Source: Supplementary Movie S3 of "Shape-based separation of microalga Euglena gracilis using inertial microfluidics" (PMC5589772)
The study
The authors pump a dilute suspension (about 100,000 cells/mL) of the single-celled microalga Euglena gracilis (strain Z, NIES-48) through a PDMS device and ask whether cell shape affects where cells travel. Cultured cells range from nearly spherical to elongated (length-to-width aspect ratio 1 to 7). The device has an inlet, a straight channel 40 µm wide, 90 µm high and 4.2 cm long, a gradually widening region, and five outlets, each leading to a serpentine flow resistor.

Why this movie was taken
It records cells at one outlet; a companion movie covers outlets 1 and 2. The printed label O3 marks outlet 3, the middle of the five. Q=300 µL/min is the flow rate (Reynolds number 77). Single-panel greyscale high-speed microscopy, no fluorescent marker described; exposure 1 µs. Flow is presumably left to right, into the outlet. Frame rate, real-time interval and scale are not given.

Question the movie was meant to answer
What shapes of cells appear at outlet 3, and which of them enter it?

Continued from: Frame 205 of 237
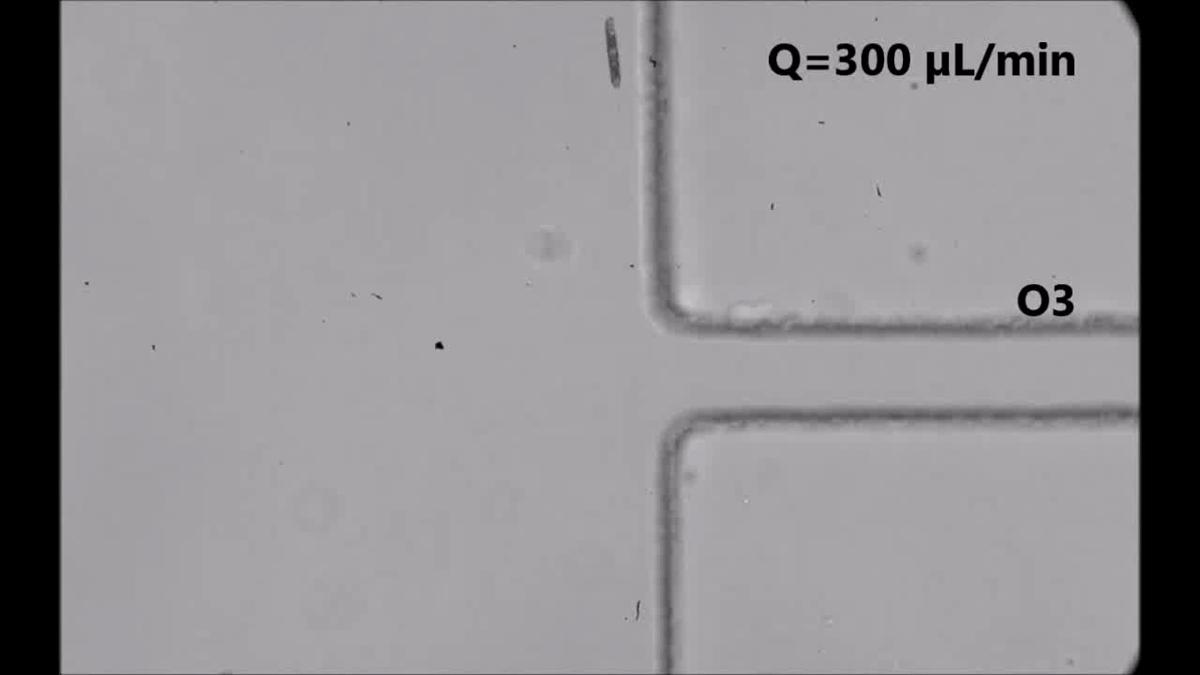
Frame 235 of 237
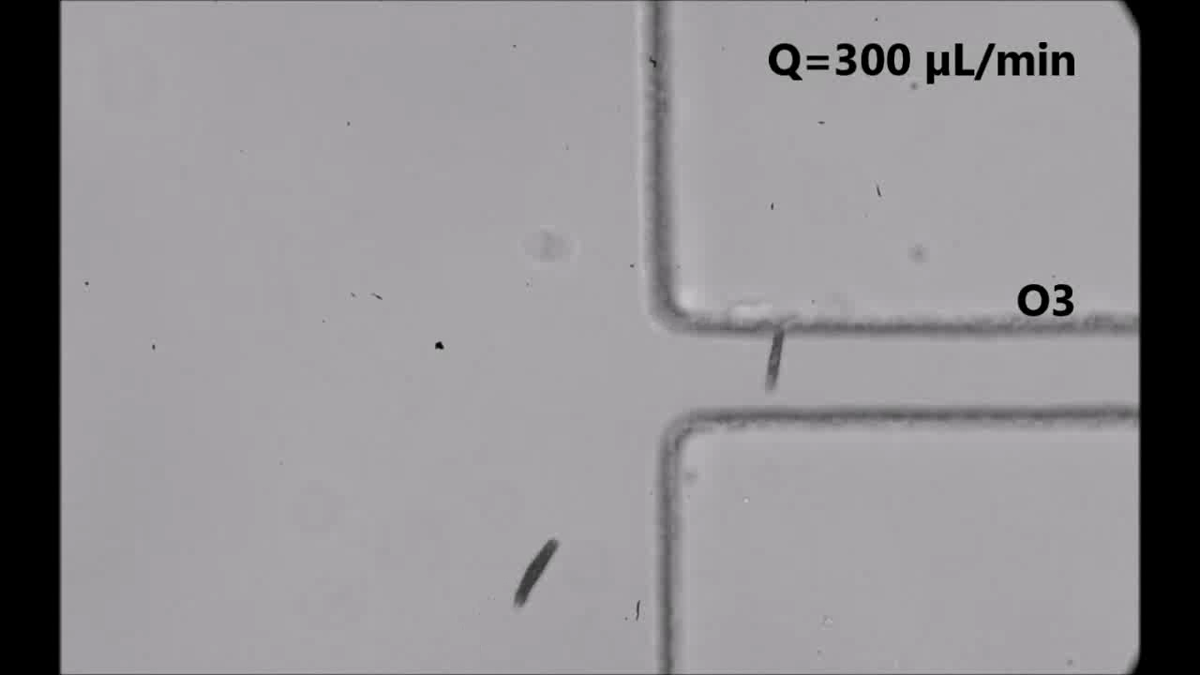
The converging flow takes the fifth *Euglena* into outlet 3, confirming that the catchment reaches over four body lengths off-axis. Along the wall its pace rises from about 0.08 to 0.2 body length per frame, as expected for fluid leaving a near-stagnant zone. It rounds the corner, probably brushing it, and its axis comes into line with the channel along the wall. Its leading end then stays at or nearly at the wall while the trailing end swings out into mid-channel, turning the body most of the way to crosswise within two frames. Slow fluid at the wall and faster fluid beyond would drive this, so wall shear is probably tumbling it as it did the second cell. Its slightly shorter appearance may be out-of-plane tilt or an end hidden by the wall, rather than pellicle contraction.

A sixth elongated cell, about five times longer than wide, comes in from the edge of the view on the fourth cell's side; its pace matches the tip that skimmed there earlier, so it is probably the same cell. Its drift steepens to about one in one at steady forward pace, making entry likely.

All five captured cells are elongated and no rounder cell has been identified nearby. Any shape sorting therefore probably happens upstream, with the mouth simply collecting what arrives.

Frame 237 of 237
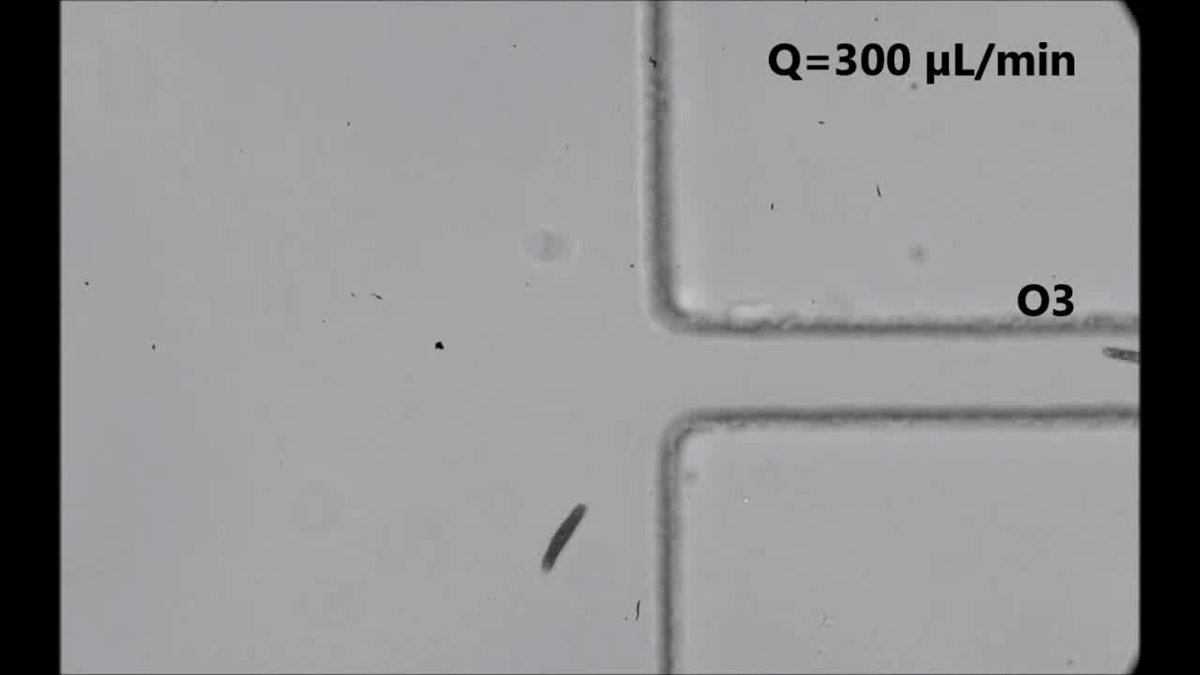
Wall shear probably completes the fifth *Euglena*'s tumble: in one frame its free end swings past the wall-side end and becomes the leading end, turning the axis by about 80° to within about 20° of the channel's, while the cell travels a little over two and a half body lengths. The next step adds less than 10° of visible turn, as expected for a rod lingering near alignment in shear, and the flow is sweeping it out. Its projected length recovers, so the earlier shortening was probably tilt or concealment, not pellicle contraction.

The sixth cell drifts inward about 1.3 parts for each part forward, its tilt nearly unchanged and its axis within about 10° of its path. Continuing this course would bring it just past the dividing wall's corner, perhaps brushing it, but the movie ends before entry.

All six cells followed are elongated, and five entered outlet 3 from both sides without visible reshaping. This answers which shapes appear here, but showing enrichment would require the culture's shape distribution and counts at the other outlets.

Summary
*Euglena* cells are carried here as passive bodies. Flow sets their route, while the pellicle holds their shape. Real time is not given, so times are frame numbers. Frame 1 shows no cells. By frame 9 the first has arrived, and six elongated cells were followed, the first four one at a time and the last two overlapping. Most came in nearly broadside, probably an orientation set by the widening flow: in the companion movie of the expansion, spindles leave the narrow channel lying along the flow and several slowly turn across it. Two cells first slipped slightly outward (46–56, 137–147). As fluid converged on outlet 3, each cell drifted inward more steeply and the spindles turned toward their direction of travel, probably through stretching and shear. Five entered: the first by frame 40, the second by 91, the third between 109 and 139, the fourth between 169 and 205, and the fifth between 205 and 235. They sped up sharply at the mouth. Wall shear probably tumbled the second (91–96) and fifth (233–236). The fifth first slid slowly along the dividing wall (205), suggesting a wide catchment. The sixth was still approaching at frame 237. None visibly steered, rounded up or lodged.

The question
The movie answers this partly. It clearly shows elongated cells at outlet 3: all six followed were about four to seven times longer than wide, and no rounder cell was identified. Frames 22, 139 and 237 show typical spindles; frame 61 shows part of the less regular, knobbed second cell. Five entered, from both sides (frames 40, 91–96, 139, 205, 235–237); the sixth's entry was likely but unseen. Alone, the movie does not show that outlet 3 selects by shape: no cell was seen choosing another outlet, six cells are few, and the clip may have been chosen as representative. The companion movie of outlets 1 and 2, at the same flow rate, supports sorting: near-round cells and one only about twice as long as wide turn into outlet 1, while cells about four to five times longer than wide enter outlet 2. Elongated cells are therefore not confined to outlet 3. Testing enrichment needs the culture's shape distribution and counts from all outlets.

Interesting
First, the followed cells approached in off-axis paths on both sides, none along outlet 3's centreline. The companion movie of the expansion fits cells leaving the straight channel on either side of centre: three cells about six or more times longer than wide lie nearest the centreline, on both sides, and near-round cells about three times farther out or more. One of the longest is almost central there, so a true gap at the centre is unproven. Confidence is moderate. Mapping hundreds of cells by aspect ratio at the channel exit, at several flow rates, would test it.

Second, the second cell carried a rounded knob that survived acceleration and tumbling (61–96). It could be a metaboly bulge frozen during a brief transit, or a fixed feature such as an abnormal end. The knob is clear; its cause is not. Collecting and filming such cells afterwards would separate these.

Third, the spindles kept their length within a few percent where measured, and the first cell's slight bow stayed about the same depth through its entry, so it is probably natural curvature. The pellicle may be stiff on this timescale, or the forces may be too small to deform it. Confidence is moderate for the lack of reshaping, low for its cause. Comparing cells with disrupted microtubules, and checking motility afterwards, would help.

